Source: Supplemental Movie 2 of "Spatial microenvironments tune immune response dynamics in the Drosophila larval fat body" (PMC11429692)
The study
The authors inject bacteria into early third-instar Drosophila larvae and use live light sheet microscopy to follow antimicrobial peptide expression in the fat body, an organ of cell sheets comparable to the liver. They ask what makes expression differ between cells.

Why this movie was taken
To follow a reporter over time in single cells of a live larva, rather than only at an endpoint. The larva was injected with E. coli-tdTomato, briefly anaesthetised with ether, glued ventral side down and imaged in halocarbon oil. Green is DptA-GFP, a transcriptional reporter for the antimicrobial peptide Diptericin-A; GFP is very stable. Magenta is His-RFP in fat body nuclei (cg>His-RFP in the caption; the Methods say r4). Single panel of maximum intensity projections, anterior to the left. The larva can twitch. The movie starts 5 h after injection; the printed clock runs from 0 to 178 min, about 2 min per frame. Scale bar 500 µm.

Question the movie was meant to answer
How does DptA-GFP signal behave over time in individual fat body cells, and does this depend on where the cells lie?

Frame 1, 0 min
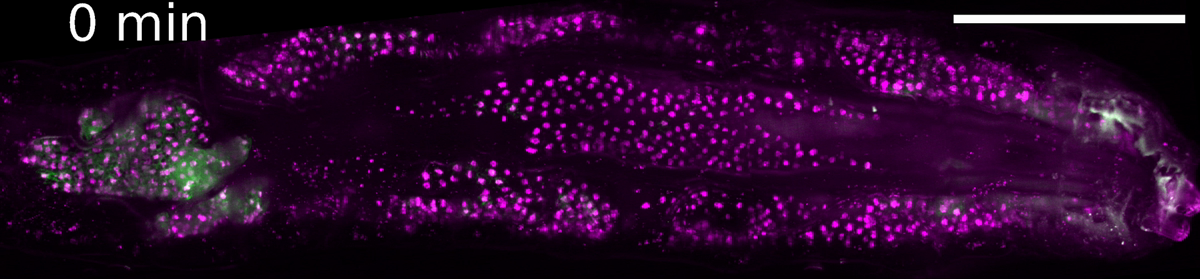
The larval fat body lies in the haemolymph as thin sheets of large polyploid cells, storing nutrients and, during infection, secreting antimicrobial peptides into the blood. From other work, DAP-type peptidoglycan shed by Gram-negative bacteria such as E. coli is sensed by PGRP-LC and activates the Imd pathway [PMC3041801]; the NF-κB factor Relish is then cleaved, enters the nucleus and switches on genes including DptA. The open circulation should carry bacteria to all lobes, so the experiment asks whether cells nonetheless respond at different times or strengths according to position.

Five hours after injection, the response has begun at both ends of the body. Cells of the anterior lobes already hold DptA-GFP in their cytoplasm, most strongly in a patch at the rear of the main lobe, while neighbours in the same sheet are much dimmer. Weaker reporter is also present in about two-thirds of cells at the rear of both posterior lateral sheets, against roughly one in six in the anterior lateral lobes and almost none in the central sheet, where His-RFP shows that fat body cells are plentiful. Only the glare at the extreme posterior end is hard to assign, since cuticle and spiracles autofluoresce there. Because GFP is stable and matures slowly, its level reports accumulated past expression; the two ends probably started earlier, transcribed faster, or both.

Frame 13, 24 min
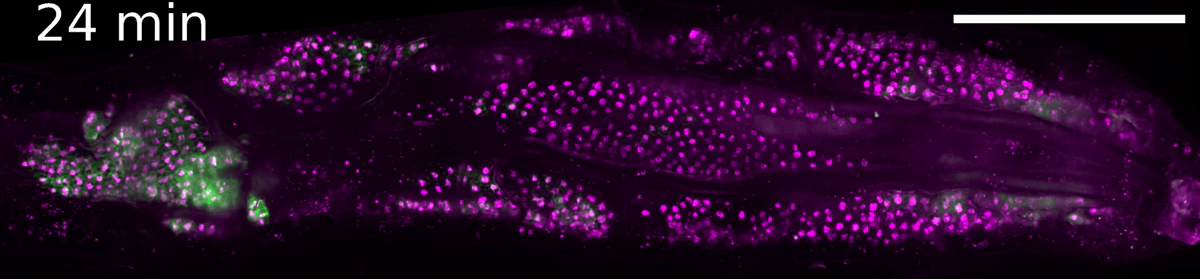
Fat body cells that were already ahead keep accumulating DptA-GFP. The rear patch of the anterior lobe dims slightly at first, then becomes clearly brighter from about 16 min, as does a small cluster just behind it. The larva's movements shift and fold these lobes, so some of the gain may come from thicker or better-exposed tissue, and the early dip need not mean reporter loss. The dimmer neighbours do not catch up, and no front of expression spreads from the patch through the sheet, which argues against simple cell-to-cell relay on this timescale.

In the anterior lateral lobes more cells become faintly positive, from about one in six to nearly half, and the cells already positive at the rear of the posterior lateral sheets begin to strengthen. The central sheet stays largely negative apart from faint reporter in a few cells at its anterior tip and middle. These separate starts probably reflect differing local exposure or Imd responsiveness. The bright posterior-end structure fades within minutes, too fast for stable GFP turnover, supporting cuticle or spiracle autofluorescence moving out of view, while the fat body just ahead of it keeps its reporter.

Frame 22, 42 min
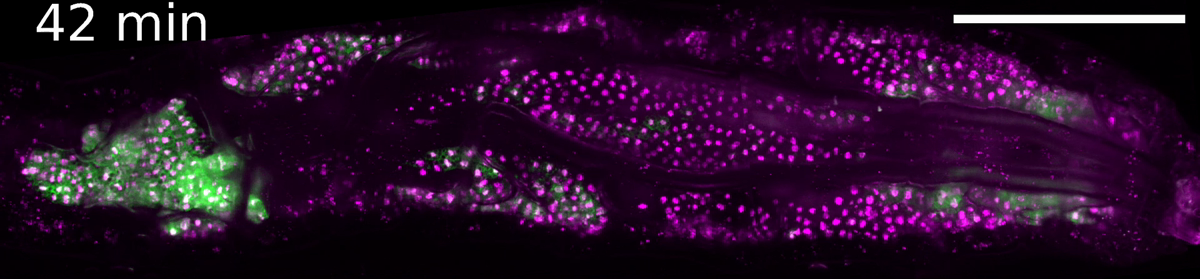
The anterior lobe is still accumulating DptA-GFP, and the rise now involves most of its cells. The rear patch brightens fairly steadily, and the rest of the sheet also gains reporter, so the dimmer neighbours are responding too, though they remain well behind. This fits cells sharing a systemic stimulus but differing in onset or transcription rate. The reporter forms a mesh around dark droplets, probably the lipid stores that fill fat body cytoplasm. Many patch nuclei now show GFP overlapping His-RFP, consistent with free GFP entering nuclei, although projection also overlays cytoplasm on them.

The anterior lateral lobes now respond on a broad scale: clearly positive cells rise from about one in twenty to roughly four in ten, part of which may be better exposure. The rear of the posterior lateral sheets gains at a similar or greater rate, to well above the mid-body. In the central sheet a few separate cells in the middle stand out and a row along one margin turns faintly positive, while most around them stay dark. Such isolated starts, far from the patch, further disfavour a spreading relay. The small cluster behind the patch narrows late, probably because tissue shifted rather than lost GFP.

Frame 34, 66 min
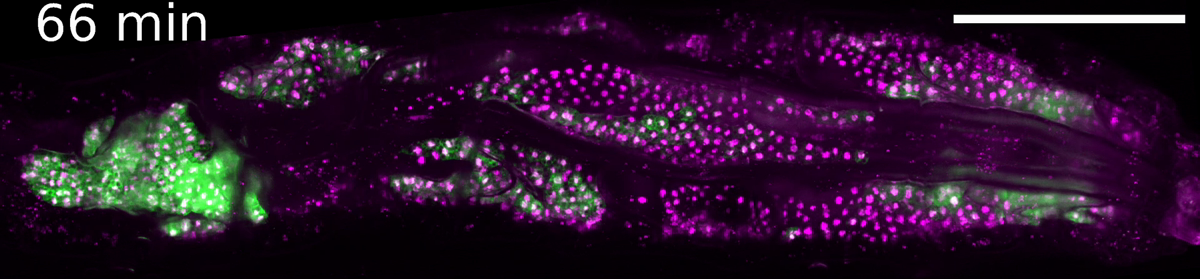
Fat body cells continue to accumulate DptA-GFP without a visible plateau, and the head-start cells keep their lead. The rear patch of the anterior lobe brightens steadily until its cells look almost uniform, though display saturation may hide remaining differences. Its boundary with the dimmer, droplet-filled part of the sheet stays in nearly the same place while both sides gain, as expected if each cell integrates its own output rather than being recruited by a brighter neighbour. In the small lobe beside it, one cell stays far brighter than adjacent cells probably bathed by the same haemolymph, pointing to cell-intrinsic differences in Imd signalling or transcription as well as regional ones.

The main recruitment is now in the central sheet, which consists of two ribbons side by side. In one, most cells of the front half turn positive together, with a pair in the middle far ahead of the rest, and its rear half begins to follow. In the other, the tip-bearing ribbon, cells at the anterior tip strengthen but the remainder stays low. The anterior lateral lobes respond more broadly, and the rear of the posterior lateral sheets gains about as much as they do. Both ends of the body therefore still lead the middle.

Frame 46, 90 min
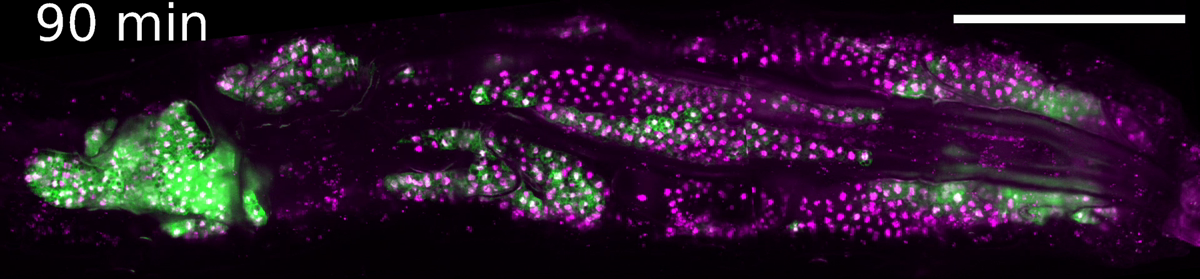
Fat body cells of both central ribbons are now committing to the response. The partner ribbon fills in along most of its length, from roughly half to three-quarters of its cells detectably positive. The middle of the tip-bearing ribbon, almost dark at 66 min, gains faint reporter in about half its cells. At that ribbon's anterior tip, the frontmost cells brighten slowly at first, then more sharply after about 82 min, and a few cells just behind them gain less steadily. Tissue movement may exaggerate the late jump, but the same tip cells were already ahead, so they probably crossed an Imd activation threshold earlier or transcribe faster. Between tip and middle, a block of cells with strong His-RFP stays nearly negative, so the response skips over it rather than spreading through it. GFP maturation means that the underlying transcription began well before this brightening.

The anterior lateral lobes accumulate reporter broadly while keeping bright and dim cells side by side. Posterior lateral sheets gain modestly, mainly toward the rear. In the anterior lobe, the front cells brighten and the contrast with the rear patch softens, but part of the patch is at display saturation, so true catch-up cannot be judged.

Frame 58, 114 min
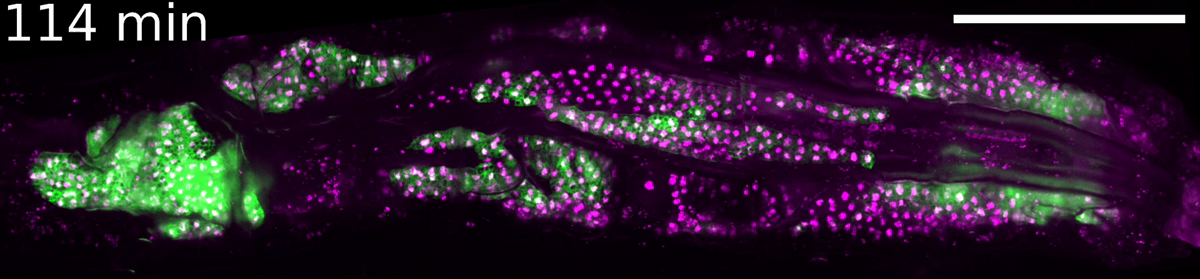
Fat body cells continue to accumulate DptA-GFP, filling in regions that had already begun. Along the partner ribbon of the central sheet, more cells show reporter around and over their His-RFP nuclei. The middle of the tip-bearing ribbon catches up, and most of its cells are now modestly positive. The block in front of that stretch stays nearly negative although positive cells lie both ahead of it and behind it, so neither group has recruited it. This sharp border within one sheet suggests a local difference in exposure or Imd competence. The posterior lateral sheets also gain, still favouring their rear halves.

One anterior lateral lobe appears to lengthen rearward, but its reporter-positive end comes into view within minutes and then shifts with the lobe. That is too abrupt for new GFP synthesis, so movement probably exposed cells that were already responding. Small puncta in the His-RFP channel have been collecting in lines along the midline between the posterior sheets since about 40 min and are still increasing. They could be haemocytes, which cg also labels [PMC5844306], or tdTomato bacteria gathering near the posterior heart; movement of that region into view may add to the rise. They carry no clear reporter.

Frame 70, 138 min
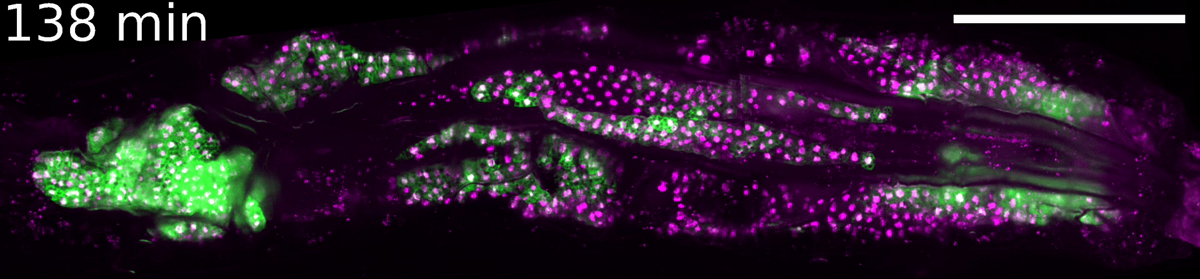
Fat body accumulation of DptA-GFP now slows sharply: after about 118 min most regions level off together, although the front of the anterior lobe still gains. That front part is mostly below display saturation, so the slowing is not only a display limit. It suggests lower net synthesis, or declining physiology in a glued, immobile larva. At the anterior tip of the central sheet, the early cells are still bright, and cells between and just behind them carry a faint cytoplasmic mesh; they are probably late, weak responders. A local signal from the bright cells cannot be excluded, but the dark block behind them is unchanged, so any such effect would be short-range.

A diffuse patch between the posterior sheets, dim until about 66 min, keeps brightening in place. It shows no clear His-RFP nuclei of its own, so it may be another tissue or deeper fat body blurred by what overlies it.

The largest change is mechanical. The paired anterior lateral lobe bends and its folds open, and one cell in it brightens, dims and brightens again within minutes. Stable GFP is unlikely to turn over that fast, so this cell is probably moving through the imaged depth or being covered. The posterior lateral sheets gain only slightly, chiefly in their rear halves.

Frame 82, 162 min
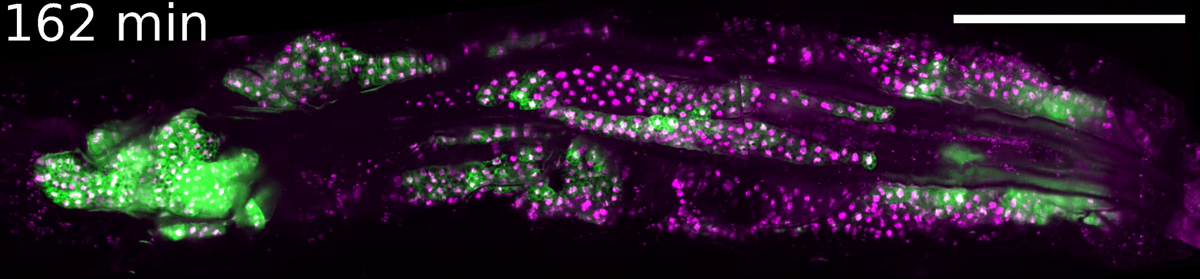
Most fat body cells now hold the DptA-GFP pattern they set up earlier, but two places in the central sheet still change. The middle of the tip-bearing ribbon keeps gaining modestly, as does the diffuse patch between the posterior sheets. The frontmost tip cells do the opposite: their reporter falls by about a third while His-RFP in their nuclei stays constant, and the bright cells just behind them are steady. Leaving the imaged depth should dim both markers, so free GFP may be escaping these cells or being quenched; the movie cannot say which. The block behind the tip remains nearly negative.

Elsewhere, near-constant brightness of a stable GFP suggests slower net synthesis, not lost reporter. In other work, PGRP-LB and Pirk (also called Rudra) damp the Imd response [PMC3041801, PMC2483946], but this movie cannot show whether they act here.

Movement continues. One strand of the paired anterior lateral lobe narrows and its front end dims as His-RFP fades with it, so that tissue is probably turning or leaving the imaged depth. Faint reporter also appears behind the opposite lobe, probably another exposed portion of fat body.

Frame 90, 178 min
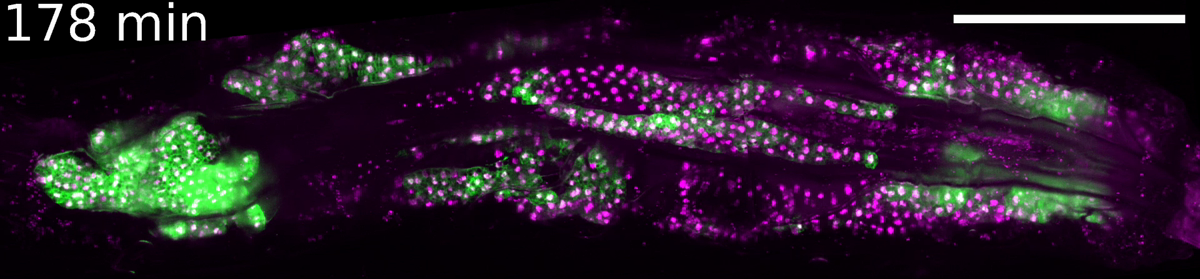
Eight hours after injection, most fat body cells hold the DptA-GFP pattern they established earlier, with little further net accumulation. The exception is the anterior tip of the central sheet, where the frontmost cells have now lost about two-thirds of their peak reporter in some 50 min while their nuclei keep strong His-RFP. The bright cells just behind them largely hold their level, so this is local, not a fall across the field. Escape of free GFP from damaged cells, with chromatin-bound His-RFP left behind, would fit but is unproven. It shows that stored reporter is not always retained.

In the same ribbon, most cells in the middle are modestly positive and the block in front of them remains nearly negative. Differences in onset or strength have thus become lasting differences in stored reporter, though stable GFP would hide cells that have since stopped transcribing.

The paired anterior lateral lobe is still moving. A reporter-positive strip emerges between its strands from about 168 min, while a bright cell at the edge of its rear part narrows and dims, along with its nucleus; tissue folding explains both better than expression does.

Both the anterior lobes and the rear posterior sheets exceed much of the mid-body. Uneven bacterial exposure remains possible, since tdTomato bacteria cannot be distinguished here from His-RFP.

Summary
The fat body secretes antimicrobial peptides into the haemolymph. In other work, peptidoglycan from Gram-negative bacteria activates Imd signalling and Relish, which switches on DptA. At 0 min (5 h after injection), the anterior lobes already held DptA-GFP, most strongly in a rear patch, and the rear of both posterior sheets held weaker reporter; the central sheet had His-RFP nuclei but almost none. By 42 min the anterior lateral lobes were responding broadly. From 42 to 90 min one ribbon of the central sheet filled in, and by 114 min so did the middle of the other, leaving a nearly negative block behind its bright tip. After about 118 min most regions levelled off together, including tissue below display saturation. From about 140 min the frontmost tip cells lost reporter while keeping His-RFP. Stable GFP records accumulated output, so the plateau suggests slower net synthesis without showing when transcription stopped. Movement and folding explain several abrupt local changes.

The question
This movie answers the question partly. DptA-GFP rose in responding cells and was mostly retained, but onset and level differed between cells. Position matters: both ends of the body led at 0 min, the anterior lateral lobes followed by 42 min and the central ribbons by 66–114 min. A second larva from the same study, imaged from 6 h, shows a similar order, with posterior sheets and anterior lobe ahead of the mid-body. Position is not everything, because bright and dim cells lay side by side and a dark block sat between positive stretches of one ribbon. No travelling front was seen. This movie is one larva, begins after the first onset and has no uninfected control; projection, movement and partial saturation limit single-cell tracking. It cannot separate earlier onset from faster transcription, or identify the cause.

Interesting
1. A sharply bordered block near the front of one central ribbon stays nearly negative to 178 min, while the tip ahead of it and the middle behind it respond. I am confident of the pattern and unsure of the cause: local exposure, or lower receptor or higher inhibitor levels. Test: stain PGRP-LC, Pirk and Relish, inject fluorescent peptidoglycan, and activate Imd genetically in all fat body cells.

2. The frontmost tip cells lose about two-thirds of their reporter by 178 min with nuclear His-RFP unchanged. I am confident of the loss; leakage from damaged cells is a guess. Test: repeat with a membrane-integrity dye and a second stable cytoplasmic marker.

3. Puncta in the His-RFP channel gather along the midline between the posterior sheets (about 40–140 min). They may be cg-positive haemocytes, known to cluster along the adult fly heart [PMC4116448], or bacteria, which in another larva of this study are concentrated near the posterior end and heart at 3 h. A bacterial store there could help explain the early rear posterior response; low confidence. Test: a haemocyte marker with bacteria in a third colour, and larvae without a heartbeat.

